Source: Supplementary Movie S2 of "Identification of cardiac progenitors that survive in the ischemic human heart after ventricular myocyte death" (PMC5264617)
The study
The authors study atypically-shaped cardiomyocytes (ACMs), a small cell population obtained in culture from the cardiomyocyte-removed fraction of adult mouse heart ventricles. They examine the behaviour of these cells in culture and look for matching cells in mouse and human heart tissue.

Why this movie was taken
It is part of the basic description of mouse ACMs kept for a long time with other cells of the same heart. ACMs from adult C57BL/6J mice were co-cultured with the ventricular myocyte fraction for 35 days; by this age the dish holds large assemblies of fused ACMs and fibroblast-like cells from the heart tissue. Single-panel, greyscale phase-contrast view on an inverted microscope; no fluorescent marker, no drug treatment stated. Frame interval, total duration and scale are not stated, and no clock or scale bar is visible in the frames. The thin green line at the right edge is probably a recording artefact.

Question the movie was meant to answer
Does anything in this culture move, where, and how does any movement in different parts of the field relate in time?

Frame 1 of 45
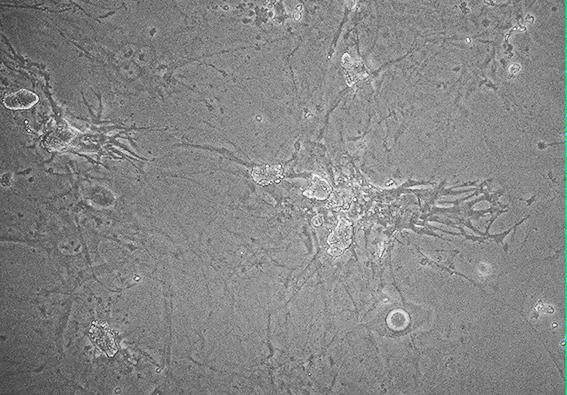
After 35 days in culture, this dish holds a mixed heart-cell community in which atypically-shaped cardiomyocytes (ACMs) have probably merged into multi-branched assemblies on a bed of fibroblast-like cells. The largest assembly has a thick, granular core and a fan of branching, tapering processes on one side. A smaller one near the left edge sends a similar spray of processes toward it, with thin, flat cells between them. Only thickness and refractive index make contrast here, so I assign cell types by shape. The compact, granular, bright-edged bodies in and around the core are probably rounded remnants of ventricular myocytes, few of which stay rod-shaped this long in culture.

In cardiac muscle generally, a membrane depolarization lets calcium in, the sarcoplasmic reticulum releases more, and myofilaments shorten; gap junctions pass the depolarization on to neighbours. ACMs are reported to beat without stimulation. If so, fused or coupled cells should contract together, whereas separate assemblies could keep their own rhythms unless a cellular bridge links them. Fibroblasts might conduct weakly or simply be tugged.

The movie tests this by asking where movement occurs and how its timing compares between regions. One still cannot show whether any cell is contracting or relaxed, so this frame serves as the reference shape.

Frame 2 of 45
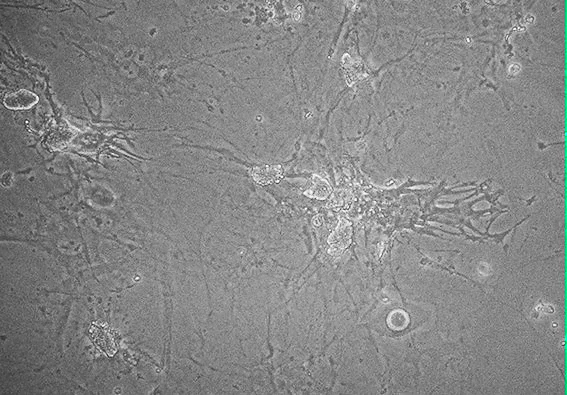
The smaller assembly contracts in this step. Its process bundle is pulled inward, the granular core shifts a little the other way to meet it, and the strand that climbs from the core past the oval body is drawn down as well. Movement converging on one point from several sides is what shortening myofilaments should produce. The distance from the core to the lowest process tip falls by about 4%, so the tips facing the large assembly are not firmly anchored: the lowest one moves with the bundle. The oval body and the flat cells below stay nearly still, which rules out drift of the dish.

The large assembly moves much less. Its rounded core bodies edge toward the fan, and the fan's outer half does not move. One small displacement cannot tell me whether this is shortening or relengthening, so I cannot yet compare the two assemblies in time. What triggers the contraction is not visible either. In cardiac cells generally it would be a depolarization followed by calcium release.

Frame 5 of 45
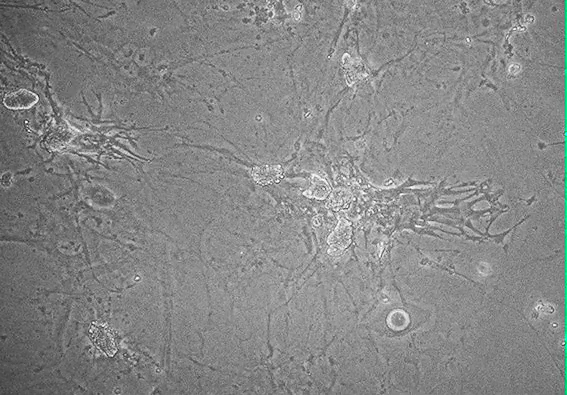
Both assemblies move in this interval, and in different ways. The smaller one relaxes: its process bundle and lowest tip slide back out to where they lay at the start, and its core settles back, which completes one contraction cycle. Relengthening myofilaments, helped by the elastic recoil of adhesions and matrix, would explain such a full return.

The large assembly's rounded core bodies, and the strands above them, now shift clearly away from the fan, further than they moved the other way in the previous step. The fan's far tips and the round cell below it stay still, so the strain is confined to the core and the fan root. This could be the core shortening or the fan root relaxing; a converging movement would show which. Cells in a field that is otherwise still must be doing this, so the large assembly is active too.

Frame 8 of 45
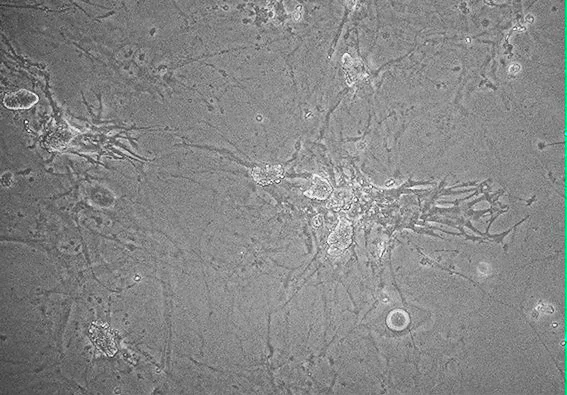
The large assembly probably contracts in this interval. Its rounded core bodies move back toward the fan, the middle of the fan edges the opposite way, and the upper and lower edges of the fan root draw together. Because the movement converges on the fan root from all sides, myofilaments there are the likeliest motor, and the core's earlier shift away from the fan was then their relaxation. The approach of core and mid-fan is only about 2% of the distance between them, and the long outer tip stays put, so adhesions or slack in the branches absorb the strain before it reaches the ends. The strands and flat cells bordering the core follow it by a smaller amount, as if tugged.

The smaller assembly stays relaxed, with its process bundle fully extended. One assembly has therefore shortened while the other rested, the first sign that they do not share a beat.

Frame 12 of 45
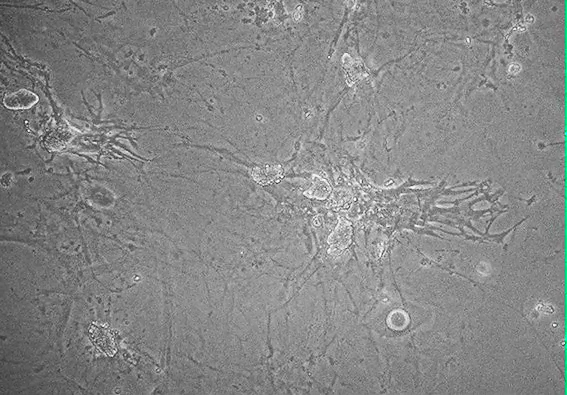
The large assembly relaxes in this interval. Its rounded core bodies, with the small bright cell at the fan root, move away from the fan again, though less far than they lay at frame 5. The shift is already present in the frame before this one and then holds, so the slight redrawing at the base of the fan is real displacement rather than image grain. The long outer tip does not follow, consistent with strain confined to the core and fan root. The relaxation may be partial, or the recording may have caught it before its end.

The smaller assembly remains at rest with its bundle extended. The large assembly has now shortened and relengthened while the smaller one did neither, which strengthens the case that a large-assembly beat does not drive the smaller one. The flat cells far from either core show no pull.

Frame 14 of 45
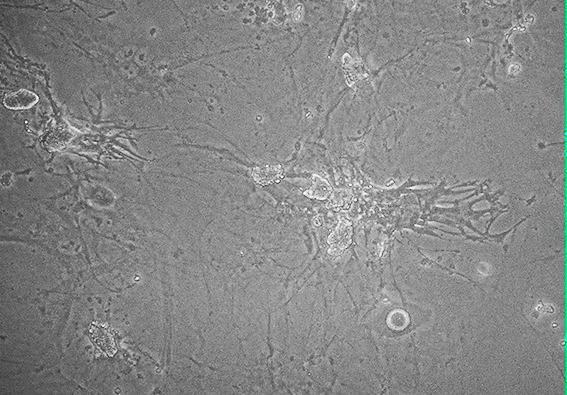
The large assembly shortens again over this short interval. Its rounded core bodies and the small bright cell at the fan root move toward the fan, a little less far than at frame 8, and the long outer tip stays where it was. This is its second contraction since the smaller assembly last moved, so the to-and-fro at the fan root is recurring, as expected of spontaneously beating heart muscle cells.

The smaller assembly stays relaxed: its granular core, forked process and tips keep their spacing. Fine processes in the gap between the assemblies are easier to follow, including a slender one reaching from the smaller assembly toward the strands of the large one, but they keep the same paths, so this is probably recovered image detail rather than outgrowth. Whether they join is not visible. If they do, they are not transmitting the large assembly's beat to the smaller one here.

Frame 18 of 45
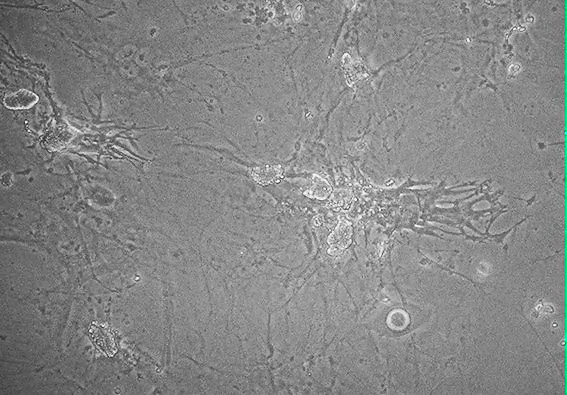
Neither assembly makes a new beat over this interval. The large one stays near its shortened shape: its rounded core bodies keep to the fan side and slip back only slightly, and the long outer tip and the round cell below the fan are still. The core may be at the end of a slow relaxation, or a quick beat may have fallen between the recorded images, since the earlier contractions took only a few frames each.

The smaller assembly is still fully relaxed, with its core, forked process and bundle in place. Its rest has now outlasted two contractions of its neighbour. With both nearly still there is nothing to compare in time in this interval, but the contrast with the preceding shifts shows that those were larger than the recording's grain.

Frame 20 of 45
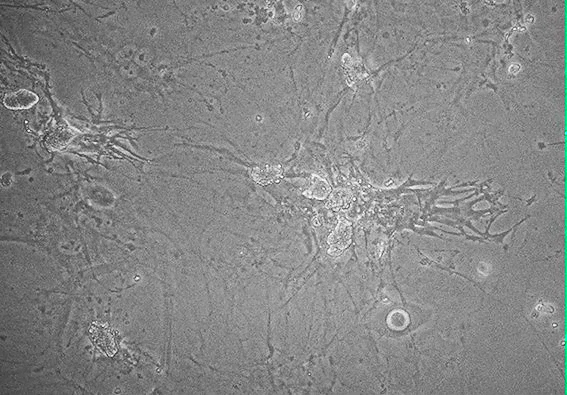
The large assembly relaxes strongly in this short interval. Its rounded core bodies move together away from the fan, almost as far as at frame 5, and the strands joining the core from above go with them. The fan root opens as the core leaves it, while the fan's outer branches and the round cell below do not move. The bodies in the core are thus carried along by the muscle around them, which is why they keep their spacing. They report the movement without showing that they contract themselves.

The smaller assembly rests, with its process bundle extended. The large one therefore repeats its cycle of shortening at the fan root and relengthening while its neighbour stays quiet, so a common pacemaker firing both at every beat is unlikely.

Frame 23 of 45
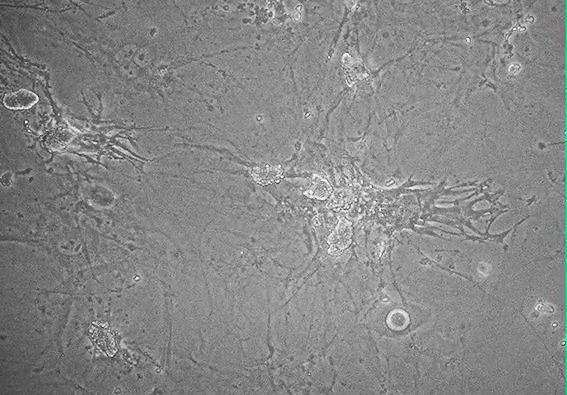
The large assembly contracts again. Its rounded core bodies swing back toward the fan, the middle of the fan moves slightly to meet them, and the granules between the core and the fan root are redrawn because they are being displaced and squeezed together. The elongated gaps further out keep their width, and the outer branches stay put. The fan's outline alone is therefore a poor gauge of beating here: strain builds in the root and core and dies away before the outer branches.

The smaller assembly holds its relaxed shape. Halfway through the movie the large assembly has shortened at frames 8, 14 and 23, whereas the smaller one has completed a single contraction, at frame 2. Different numbers of contractions in the same period point to separate rhythms, although a slow assembly that answers only some beats of a fast one would look similar.

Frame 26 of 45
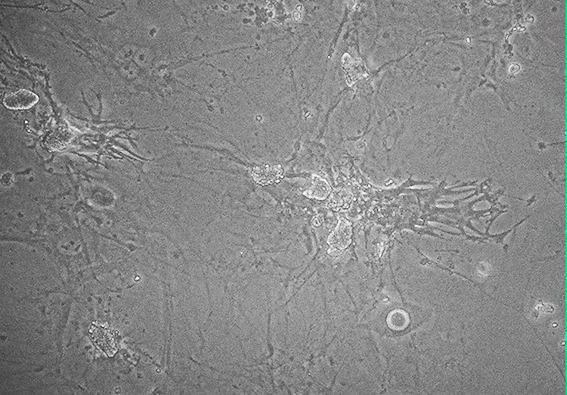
The large assembly relaxes once more. Its rounded core bodies and the small bright cell at the fan root shift away from the fan by an amount that fits its earlier relaxations, and the outer fan stays in place. The repeated return to nearly the same two shapes marks this as a reversible contraction cycle rather than cell migration or slow remodelling.

The smaller assembly is still essentially at rest. Its inner bundle may sit very slightly nearer the core than in the preceding frames, but the change is close to the limit of what can be seen and I would not call it a beat. The thin cell below the fan regains definition without moving, so its earlier fading was a recording effect rather than retraction. Contraction confined to one assembly at a time remains the simplest reading.

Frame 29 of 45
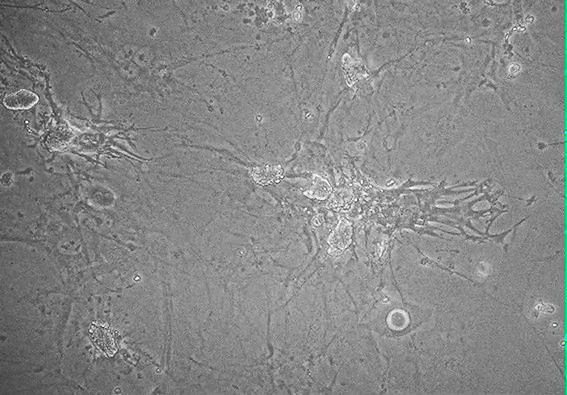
Both assemblies contract in this interval. In the smaller one, the process bundle and the lowest tip are drawn toward the core and the core shifts to meet them, so that the inner bundle becomes compact. The shortening is about 3% of the core-to-tip distance at rest, slightly less than at frame 2 but in the same places and directions. The oval body and the flat cells below barely move. This is its second contraction, after a long rest.

In the large assembly, the core bodies and the small bright cell move toward the fan, as in its earlier contractions. For once both are shortened in the same image. That coincidence could come from coupling, but the large assembly has shortened several times while the smaller one rested, so two separate rhythms meeting by chance explain it at least as well.

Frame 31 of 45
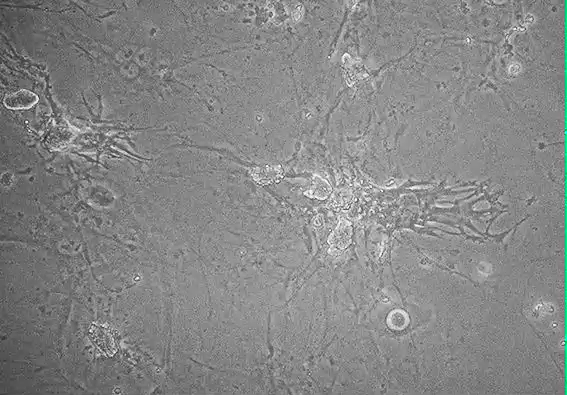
Both assemblies hold the contracted shape they had at the last note. In the smaller one, the process bundle and lowest tip remain drawn toward the core, and the core remains shifted toward the bundle. In the large one, the rounded core bodies remain on the fan side. The inner bundle of the smaller assembly shows crossing strands more clearly, but the strands have not moved back out, so this is a change in image detail and not relaxation.

This interval says little about how long a contraction lasts, because the recording repeats each image for about three frames. The hold is probably one moment shown again rather than sustained tension in the muscle. For the same reason it adds no independent evidence that the two assemblies are shortening together.

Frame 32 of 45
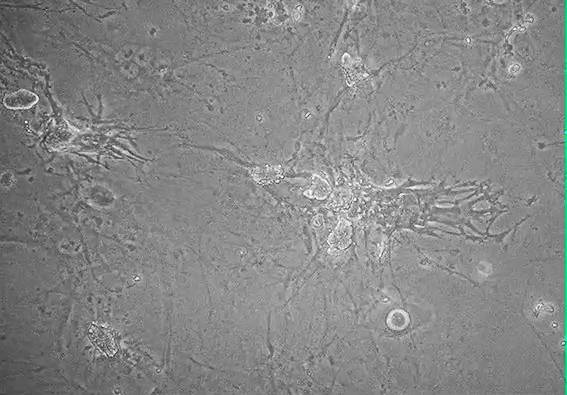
Both assemblies relax in this single step. The smaller one returns completely: its process bundle and lowest tip slide out to their resting places and its core moves back, closing its second contraction cycle. The large one relengthens in part, its rounded core bodies moving away from the fan but stopping short of their positions at frames 5 and 20. The outer fan and the round cell below stay still. Texture is also redrawn over cell-free areas, but those areas show no displacement, so the movement belongs to the two assemblies.

The contracted shape of the smaller assembly has again lasted for no more than one distinct image, which fits a brief twitch rather than a slow, sustained squeeze. The two assemblies have relaxed in the same step, but to different extents, and a sharing of one interval is weak evidence for coupling.

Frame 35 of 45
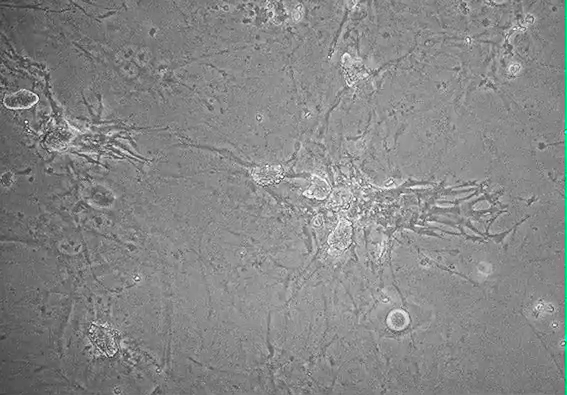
The large assembly relengthens further in this interval. Its rounded core bodies shift again away from the fan, to about where they lay at frame 26, while its outer branches, enclosed gaps and long outer tip stay in place. Taken with the last step this could be one relaxation caught in two stages, although the distinct images are too few to exclude an unseen beat between them.

The smaller assembly is at rest. Its granular core looks darker and more sharply bounded, but neither the core nor the attached processes move, and in its two real contractions the bundle was clearly drawn inward. The darkening is therefore recovered image detail rather than shortening. The two assemblies again behave differently within the same interval.

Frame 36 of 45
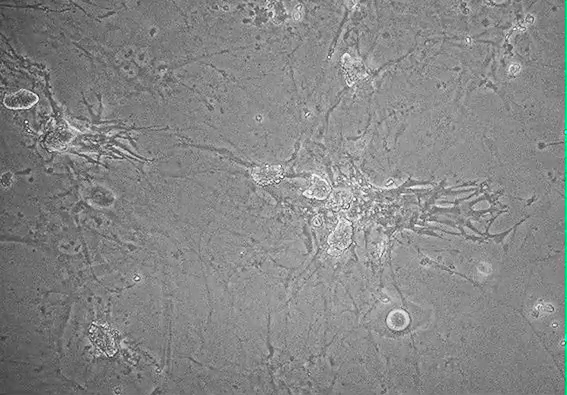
Neither assembly contracts or relaxes over this single-frame step. The large one keeps its core bodies in the relaxed position away from the fan, and the fan's branch junctions, enclosed gaps and long outer tip coincide with their earlier places. The smaller assembly keeps its bundle extended and its forked process and tips in place.

The smaller core looks more granular and less evenly dark, but texture is redrawn at the same moment across the flat fibroblast-like cells and over cell-free areas, so this is not a sign of shortening. The step probably shows one moment twice. It adds nothing about timing, but it shows how the field looks when texture alone changes, against which the real contractions stand out.

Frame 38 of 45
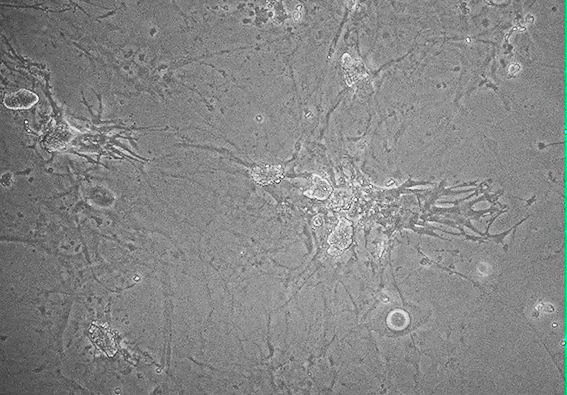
The large assembly contracts in this interval while the smaller one rests. Its rounded core bodies and the small bright cell at the fan root move toward the fan, as in its earlier contractions, and the long outer tip and the thin cell below do not move. The core and upper strands travel together, so the pull at the fan root reaches tissue on the far side of the core.

The smaller assembly's core looks darker and its inner bundle better outlined, but the bundle and lowest tip keep their resting reach, unlike at frames 2 and 29, when both were drawn clearly inward. This is therefore sharpened detail and not a third contraction. The large assembly has now beaten again without its neighbour, so their shared contraction at frame 29 was probably a coincidence or, at most, an occasional response.

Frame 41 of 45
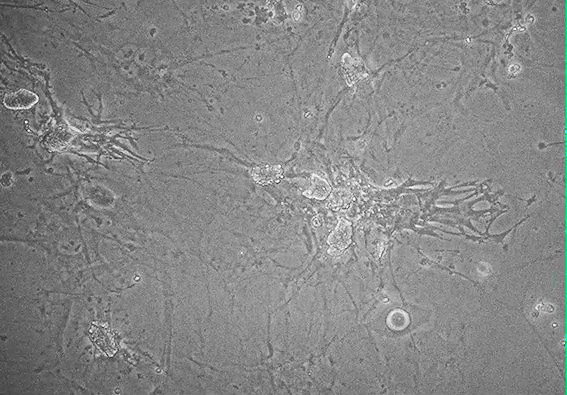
The large assembly relaxes in this interval, with one of its widest movements so far. Its rounded core bodies and the small bright cell at the fan root move away from the fan while the middle of the fan slips slightly outward, so the fan root opens from both sides. The long outer tip and the cluster at the far end of the core hold their places, or nearly so. Relengthening myofilaments at the fan root would release the core in this way.

The smaller assembly stays at rest. Its inner strands look more separate, but its bundle and lowest tip show no movement beyond the grain, and nothing like its two clear contractions. The movement is therefore confined to the large assembly, and this interval supports separate rhythms rather than a shared relaxation.

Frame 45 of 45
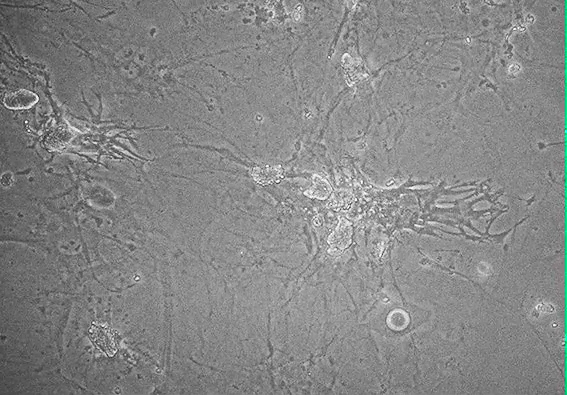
The large assembly contracts again as the movie ends. Its rounded core bodies and the small bright cell move toward the fan, reversing the last note's relaxation, and the middle of the fan moves slightly the other way to meet them. The approach is again about 2% of the distance from core to mid-fan. The long outer tip does not draw back, so the far ends of the fan still act as fixed points, and the round cell below is still.

The smaller assembly remains relaxed, with its bundle and lowest tip at their resting reach. Since its second contraction ended, at frame 32, the large assembly has shortened twice more without it. One assembly beats often and weakly at its fan root, the other rarely and strongly along its process bundle. They therefore probably follow their own rhythms, although the slow one could still respond occasionally to the fast one.

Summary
ACMs at 35 days in culture probably form two multi-branched assemblies on fibroblast-like cells, each with a granular core and a fan of tapering processes. Both beat. In the smaller one, the process bundle and lowest tip are drawn toward the core, and the core shifts to meet them, at frames 2–4 and again at frames 29–31; each time it shortens by about 3–4% of the core-to-tip distance and then returns fully. In the large one, the rounded core bodies swing toward and away from the fan in every part of the movie, by about 2% of the distance from core to mid-fan. This movement converges on the fan root from all sides, so the shift toward the fan is probably the contraction.

In cardiac muscle generally, calcium-triggered myofilament shortening drives such beats. I saw neither calcium nor myofilaments here, and cell identities rest on shape. The outer fan of the large assembly stays fixed, so its strain dies out along the branches. Strands and flat cells beside its core are tugged slightly, while the rest of the fibroblast-like layer is still. Frequent redrawing of texture across the field moves nothing. I saw no growth, division or clear cell migration.

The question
Yes: two parts of the culture move, and their timing differs. The smaller assembly shortens twice, about 27 frames apart. The large assembly is on its contracted side at frames 2, 8, 14–18, 23, 29, 38 and 45 and on its relaxed side at frames 5, 12, 20, 26, 35 and 41. It therefore goes through several cycles, roughly one every six to nine frames, while the smaller one rests. The two are contracted together at frames 2 and 29, but five contracted phases of the large assembly pass with no response in the smaller one.

The assemblies therefore beat individually rather than in step. With only two beats of the smaller one, I cannot exclude that it sometimes follows the large one. Each image is held for about three frames, leaving some 16 distinct moments, so brief beats may be missed, the large assembly's rate may be underestimated, and neither rate can be put in seconds.

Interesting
First, both fans point the same way, so the smaller assembly's processes face the large one while the large one's face away. The flat layer or its matrix might align them, or this could be chance with only two assemblies. The polarity is clear; its cause is a guess. Measuring fan angles in many dishes and on patterned matrix would test it.

Second, slender processes lie in the gap between the assemblies, and those on the facing side of the large one shift faintly toward the smaller one when it contracts. A weak mechanical tether is therefore likely, yet the beats stay separate, so electrical conduction across the gap is probably absent or unreliable. Cultured ACMs do move connexin-43 toward their edges within days (PMC9313223), so a missing cell-to-cell contact may matter more than missing gap-junction protein. Calcium imaging before and after laser-cutting the processes, with connexin-43 staining and dye transfer, would test it.

Third, granular rounded bodies stay lodged in the large core and ride with each beat. They may be dead myocyte remnants that are carried passively: ACMs are reported to pull attached cells while beating, to fuse only with other ACMs, and to outlive ventricular myocytes in culture (PMC9313223). Their passive movement does not settle their identity. Labelling the myocyte fraction before co-culture, then adding viability and membrane dyes, would distinguish debris, attachment and fusion.

